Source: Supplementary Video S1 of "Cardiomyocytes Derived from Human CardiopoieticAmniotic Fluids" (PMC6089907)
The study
The authors grow cells from human mid-trimester amniotic fluid samples (16-17 weeks of pregnancy), sort the samples by their expression of the stem cell markers SSEA4, OCT4 and CD90, and test whether they can be driven towards the cardiac lineage. In the monolayer protocol, cells on Matrigel receive activin A and BMP4 for 24 h, then VEGF for 72 h, then ascorbic acid and 5-aza-2'-deoxycytidine, and are analysed after 15 days.

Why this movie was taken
It belongs to the functional examination of the cells after the differentiation protocol. It appears to be a single field of a living, dense culture in plain transmitted light, with no fluorescent marker; the bluish tint is not a reporter. The text mentions no drug or electrical stimulation for this movie. The exact day of culture is not stated for it, but is probably about day 15. There is one panel, with 41 frames. Frame interval, total duration and scale are not given, and no clock or scale bar is visible.

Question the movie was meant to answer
Do the cells in this culture show any spontaneous mechanical activity after the protocol, and if so, where in the field and with what time pattern?

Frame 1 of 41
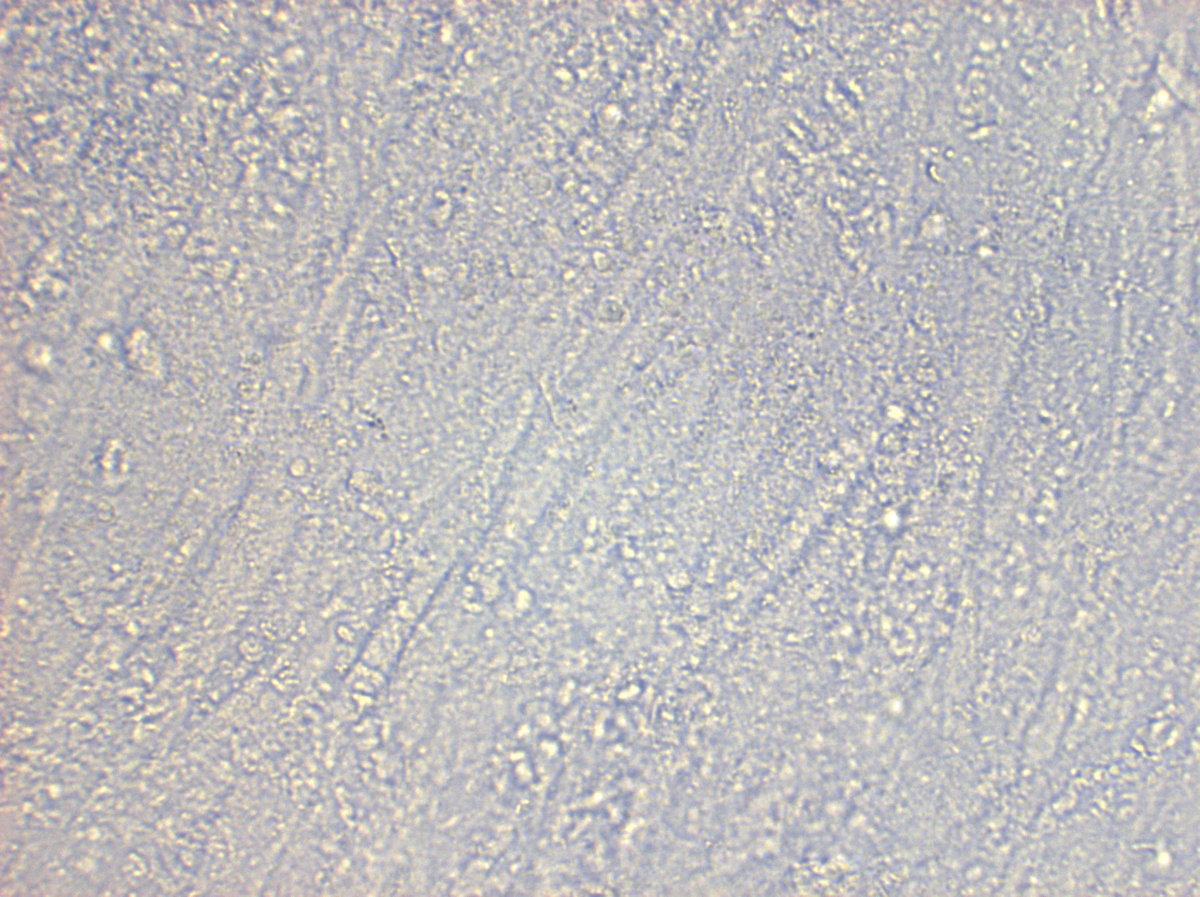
The culture is a crowded sheet of human amniotic fluid cells, a mixed fetal population, grown on Matrigel and taken through a cardiac protocol: activin A and BMP4 to push cells toward mesoderm, VEGF to favour cardiovascular progenitors, then ascorbic acid and the demethylating agent 5-aza-2'-deoxycytidine to ease cardiac genes on. In a working cardiomyocyte, a spontaneous depolarisation opens L-type calcium channels, the entering calcium releases more from the sarcoplasmic reticulum, and sarcomeres shorten and relax within about a second; gap junctions spread the beat to neighbours. The movie asks whether any of these cells do this unprompted. A beat should appear as a brief, repeated displacement and return of cell contents, whereas stromal cells' actomyosin normally pulls slowly and steadily, and loose particles only jitter.

At this moment the cells are confluent and flattened, with long, roughly parallel borders running obliquely through the sheet, suggesting spindle-shaped, mesenchymal-like cells aligned by crowding. Granules and refractile vesicles, perhaps lipid droplets, vacuoles or remnants of dying cells, are packed between and over them and can serve as natural motion markers. No striations or distinct raised cluster can be made out, and one still frame cannot distinguish rest from contraction, so cardiac identity and activity remain open.

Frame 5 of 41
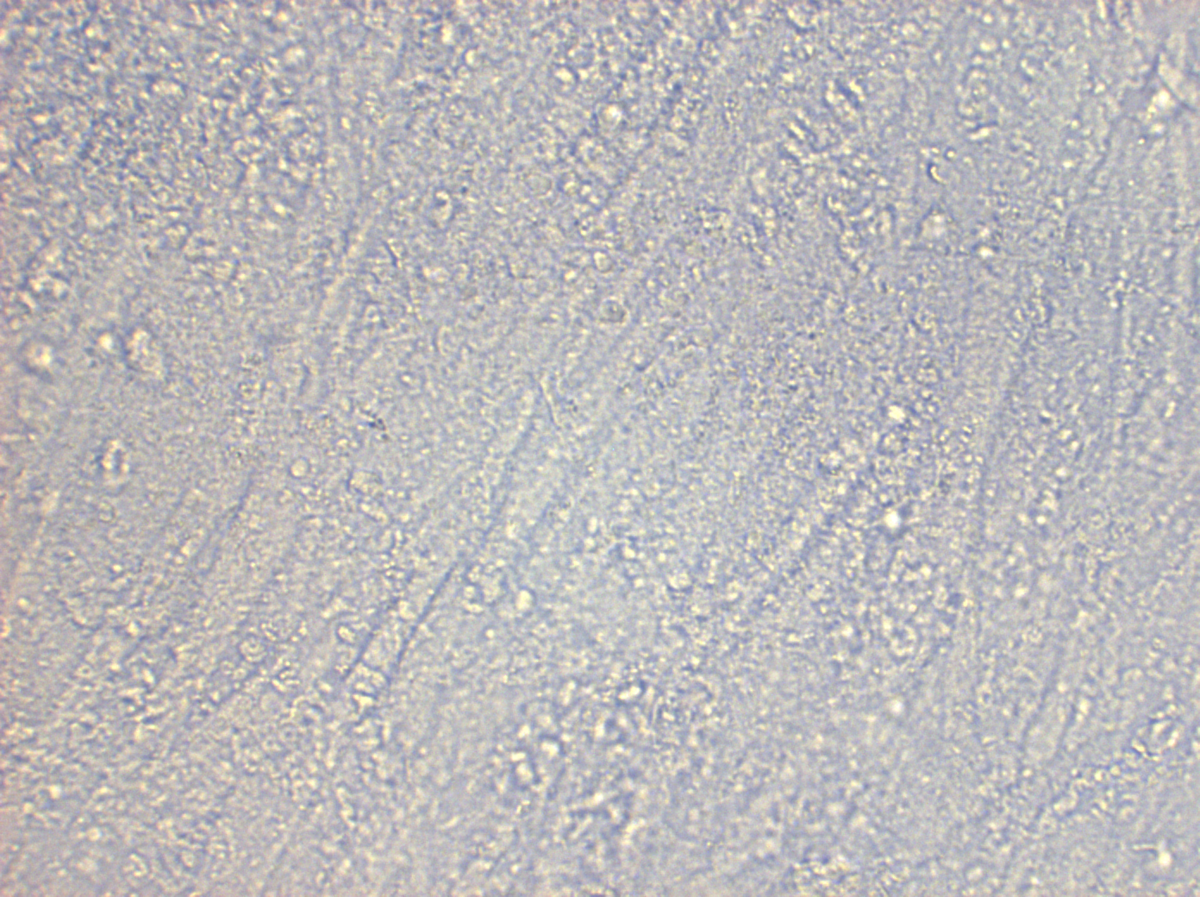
The sheet makes one brief excursion, at frame 4, and is back at rest by frame 5. In frame 4 the vesicle left of centre turns from a hollow ring into a filled bright spot, a vesicle above centre loses its rim and the central filament-like structure thickens, so a different depth of the layer has come into focus. Vesicles throughout the field shift together by roughly 0.15% of the field width, in about the direction of the oblique cell borders, and keep their spacing. Frames 1 to 3 and 5 show only fine flicker on a very slow, uniform drift.

A contracting cell thickens as it shortens and can lift its attached neighbours, and elastic adhesions and Matrigel would then settle them; a twitch in thicker cells or outside the field could therefore do this. But local sarcomere shortening should draw vesicles on opposite sides of a cell toward one another, and none does. A knock to the dish or a touch on the focus would look much the same. One event gives no rhythm, and with the frame interval unknown its speed cannot be stated.

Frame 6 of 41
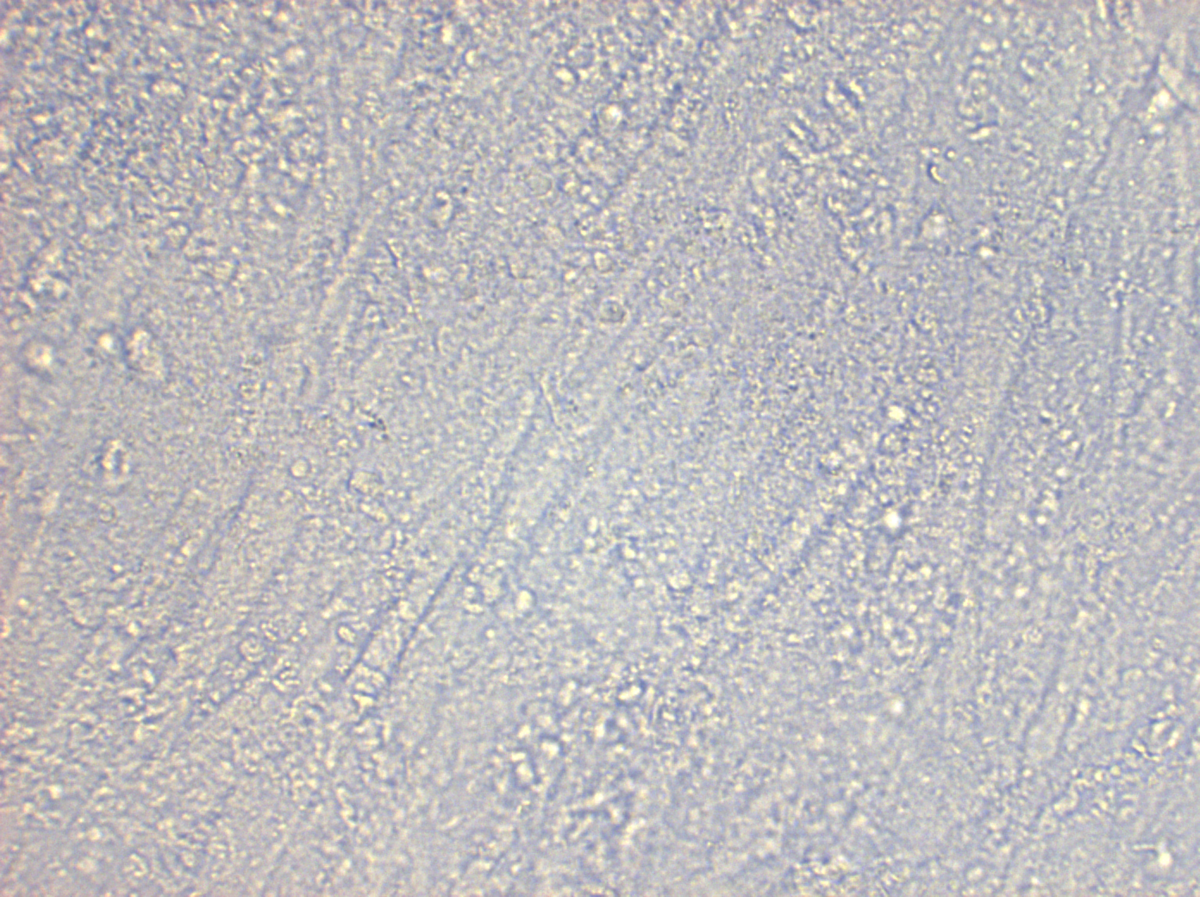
The sheet stays at mechanical rest two frames after the excursion at frame 4, with no sign that any cell is shortening. Even in the granular cells right of centre and the smoother cells beside them, large vesicles on opposite sides keep their positions and spacing. The oblique cell borders stay straight. What differs is fine granular texture, with no shared direction and far smaller than the change at frame 4, so it could be organelle jitter or camera noise.

A contracting cell should pull its contents coherently toward its middle and tug its neighbours through their adhesions; neither is visible here. Steady actomyosin tension may still hold these aligned cells taut, but it would not show as movement over one frame. The quiet shows that the excursion was not followed at once by a second one, which fits a pause between beats as well as a single outside disturbance.

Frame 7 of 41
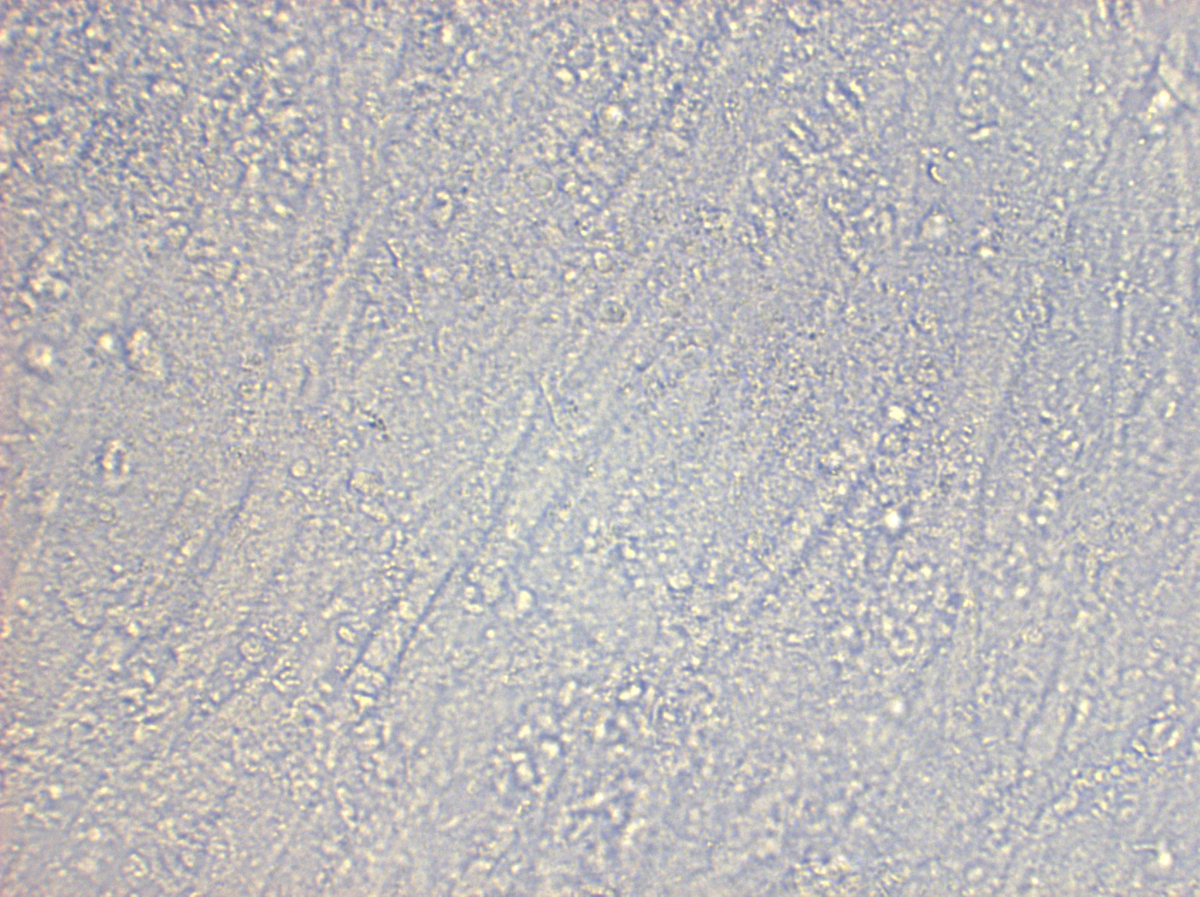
The sheet remains mechanically at rest, and no cell visibly shortens or relaxes. The large vesicles in the granular cells below and right of centre keep their places relative to one another and to vesicles across the smoother cells between them, so no local pull is detectable on either side. The fine granular texture again differs without a shared direction, and cannot be assigned to contraction.

Because these vesicles lie in several neighbouring cells, their shared stillness also argues against a coupled wave of shortening crossing this part of the sheet at this moment. It does not show that the cells are electrically silent: calcium can rise without visible movement if sarcomeres are immature or the cells are held firmly by Matrigel and their neighbours. Whether this is a pause between beats, or quiet after a single disturbance at frame 4, remains undecided.

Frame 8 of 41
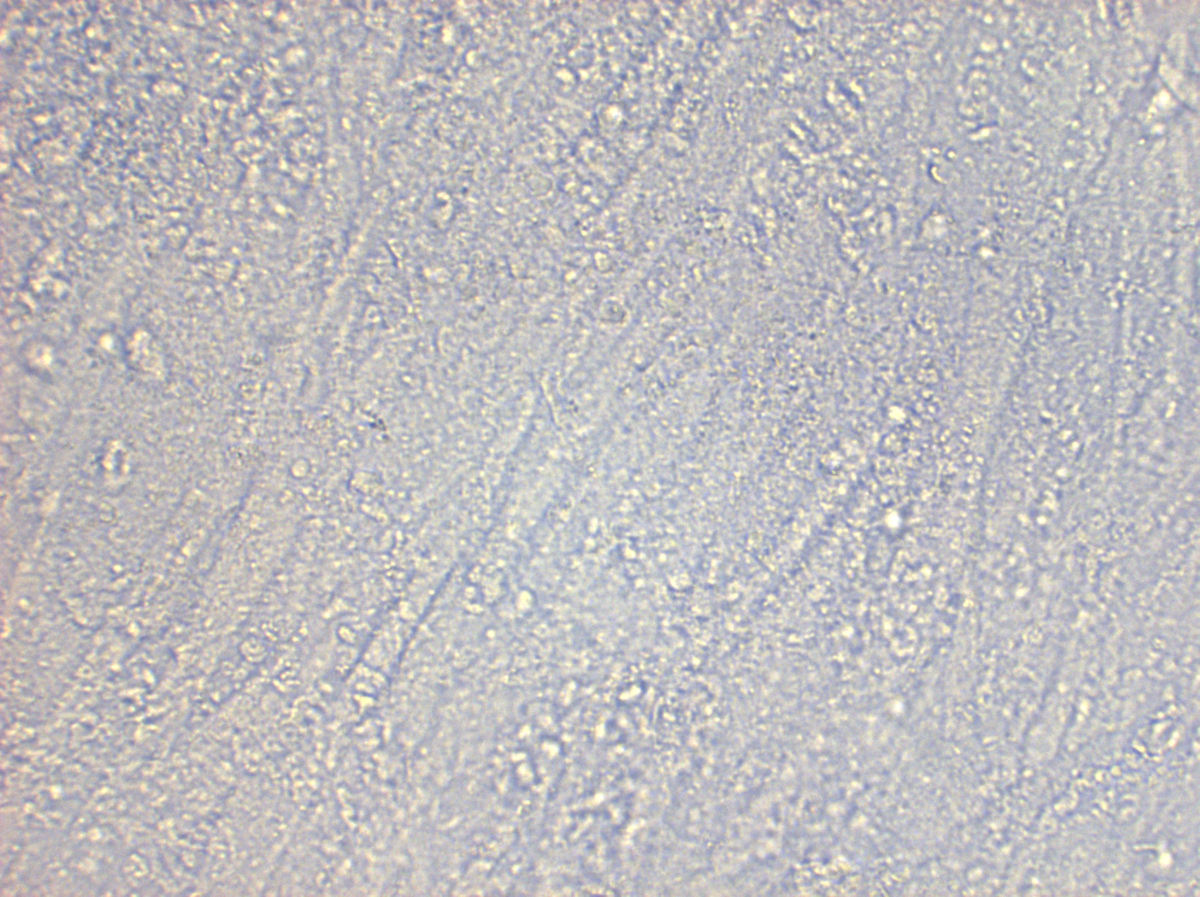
The cells stay at mechanical rest for another frame, with no shortening or recoil that I can resolve. The large vesicles in the granular cells right of centre keep their distances from those in the cluster below and from the thin filament-like structure near the centre, and the oblique borders hold their line. Only fine granular texture differs, again with no shared direction.

The resting arrangement is therefore the same after the excursion at frame 4 as it was before, apart from a slow drift shared by the whole field, and it can serve as the baseline for judging any later twitch. It also gives no sign of slow, cumulative shortening, though ordinary actomyosin remodelling usually takes minutes or longer and could easily be missed in a short recording. Whether the cells are between beats or simply not contractile is still undecided.

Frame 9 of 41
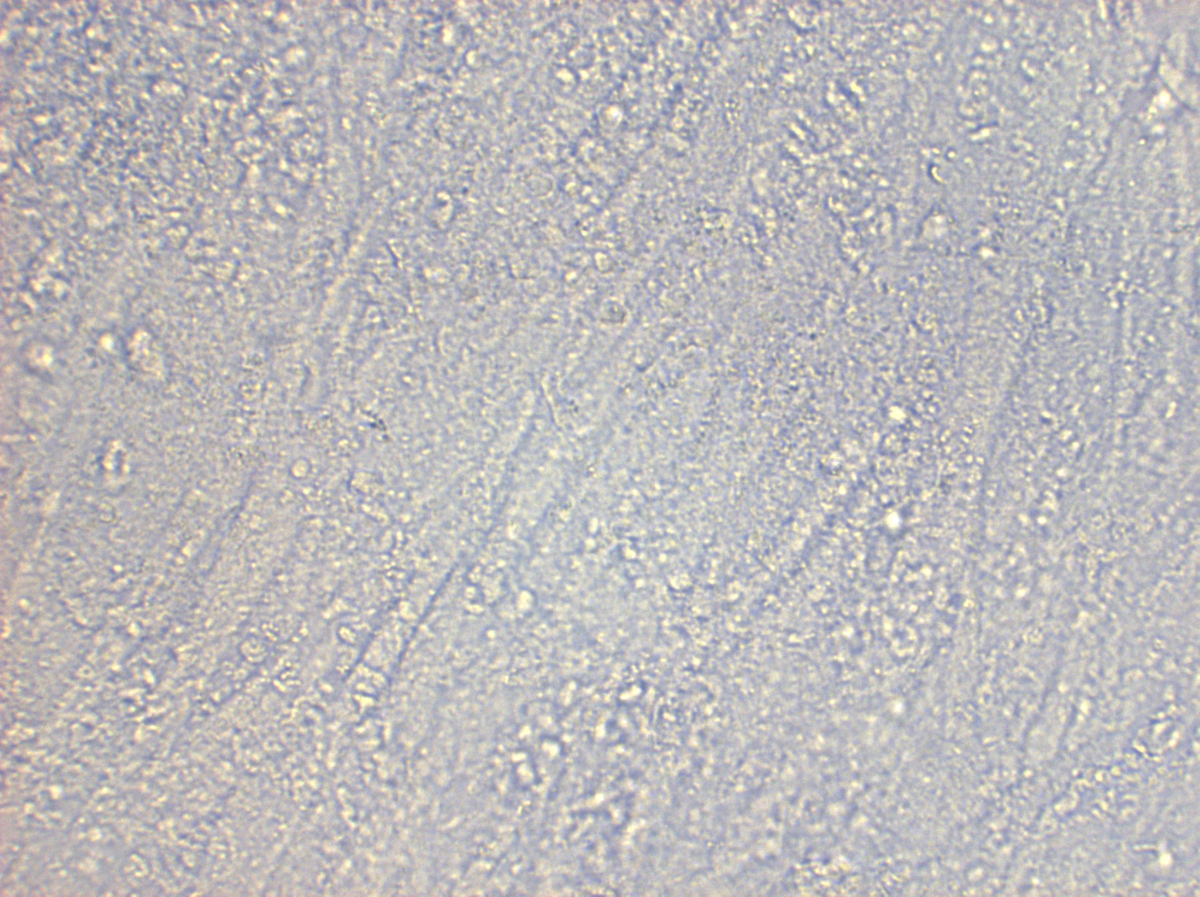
The cells remain at mechanical rest, with no shortening, recoil or passing wave of tension that I can resolve. The large vesicles in the granular cells right of centre, those in the cluster below and the single vesicle beside the smoother cells all keep their mutual spacing. The thin filament-like structure near the centre does not tilt or shift either. Only the finest granules differ, without a shared direction, so the change is probably organelle jitter or camera noise.

This is the fifth frame of rest since the excursion at frame 4. A slow contraction stretched over these frames should by now have begun to bring vesicles closer together, and none does. A long pause between beats, very small or brief twitches between frames, and a single outside disturbance at frame 4 all remain possible.

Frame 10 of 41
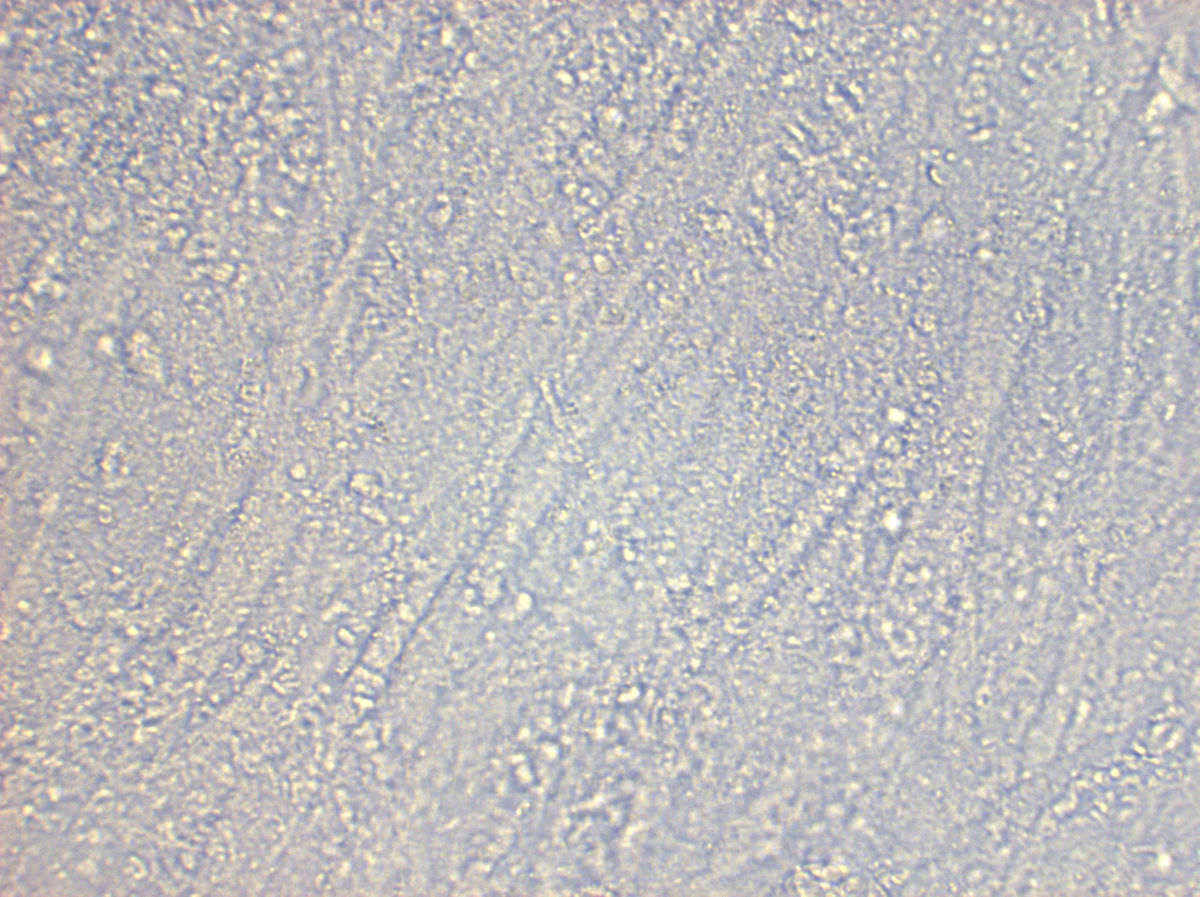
The sheet makes a second excursion, six frames after the first and of almost the same form and size. Left of centre, the vesicle that appeared as a hollow ring again becomes a filled bright spot. A ringed vesicle above centre and a darker one nearer the middle lose their sharp rims, and granules elsewhere in the sheet also change appearance. The larger vesicles shift together by about 0.16% of the field width, again roughly along the cells, but keep their spacing, and the oblique borders neither bend nor converge.

Recurrence makes a single accidental knock less likely and spontaneous twitching more plausible: a contracting cell thickens as it shortens and can carry its attached neighbours through the focal plane, even from just outside the field. Repeated refocusing or vibration of the dish would look much the same, and the wide spread of the change, without a local centre of pull, makes that at least as likely. Two events do not establish a rhythm, and whether this one recovers is not yet seen.

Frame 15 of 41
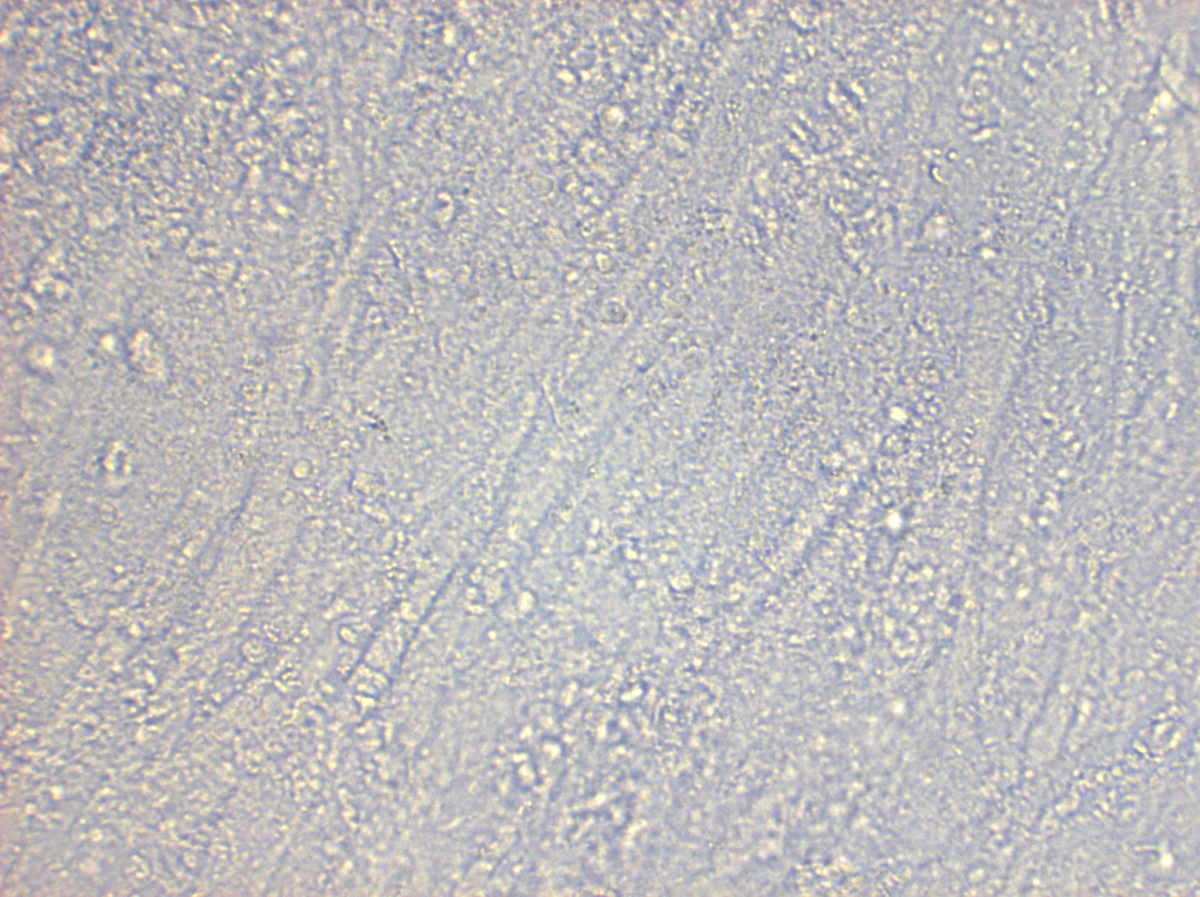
The sheet returns to its resting arrangement almost at once and stays there. By frame 11 the ringed vesicle above centre and the darker one nearer the middle have their rims back, and the vesicle left of centre is again a hollow ring rather than a filled spot. Through frame 15 these vesicles, the thin central filament-like structure and the oblique borders hold still apart from fine flicker.

The change at frame 10 was therefore a brief excursion with full recovery, like that at frame 4, not lasting remodelling or slow focus drift. A twitch would do this if calcium was quickly cleared and elastic adhesions and Matrigel pulled the cells back. Yet the recovery shows only a small, shared shift with the change of focus, and no cell stands out as the centre of pull, so a repeated disturbance of the dish fits equally well. The two events are six frames apart, so a third near frame 16 would favour a rhythm.

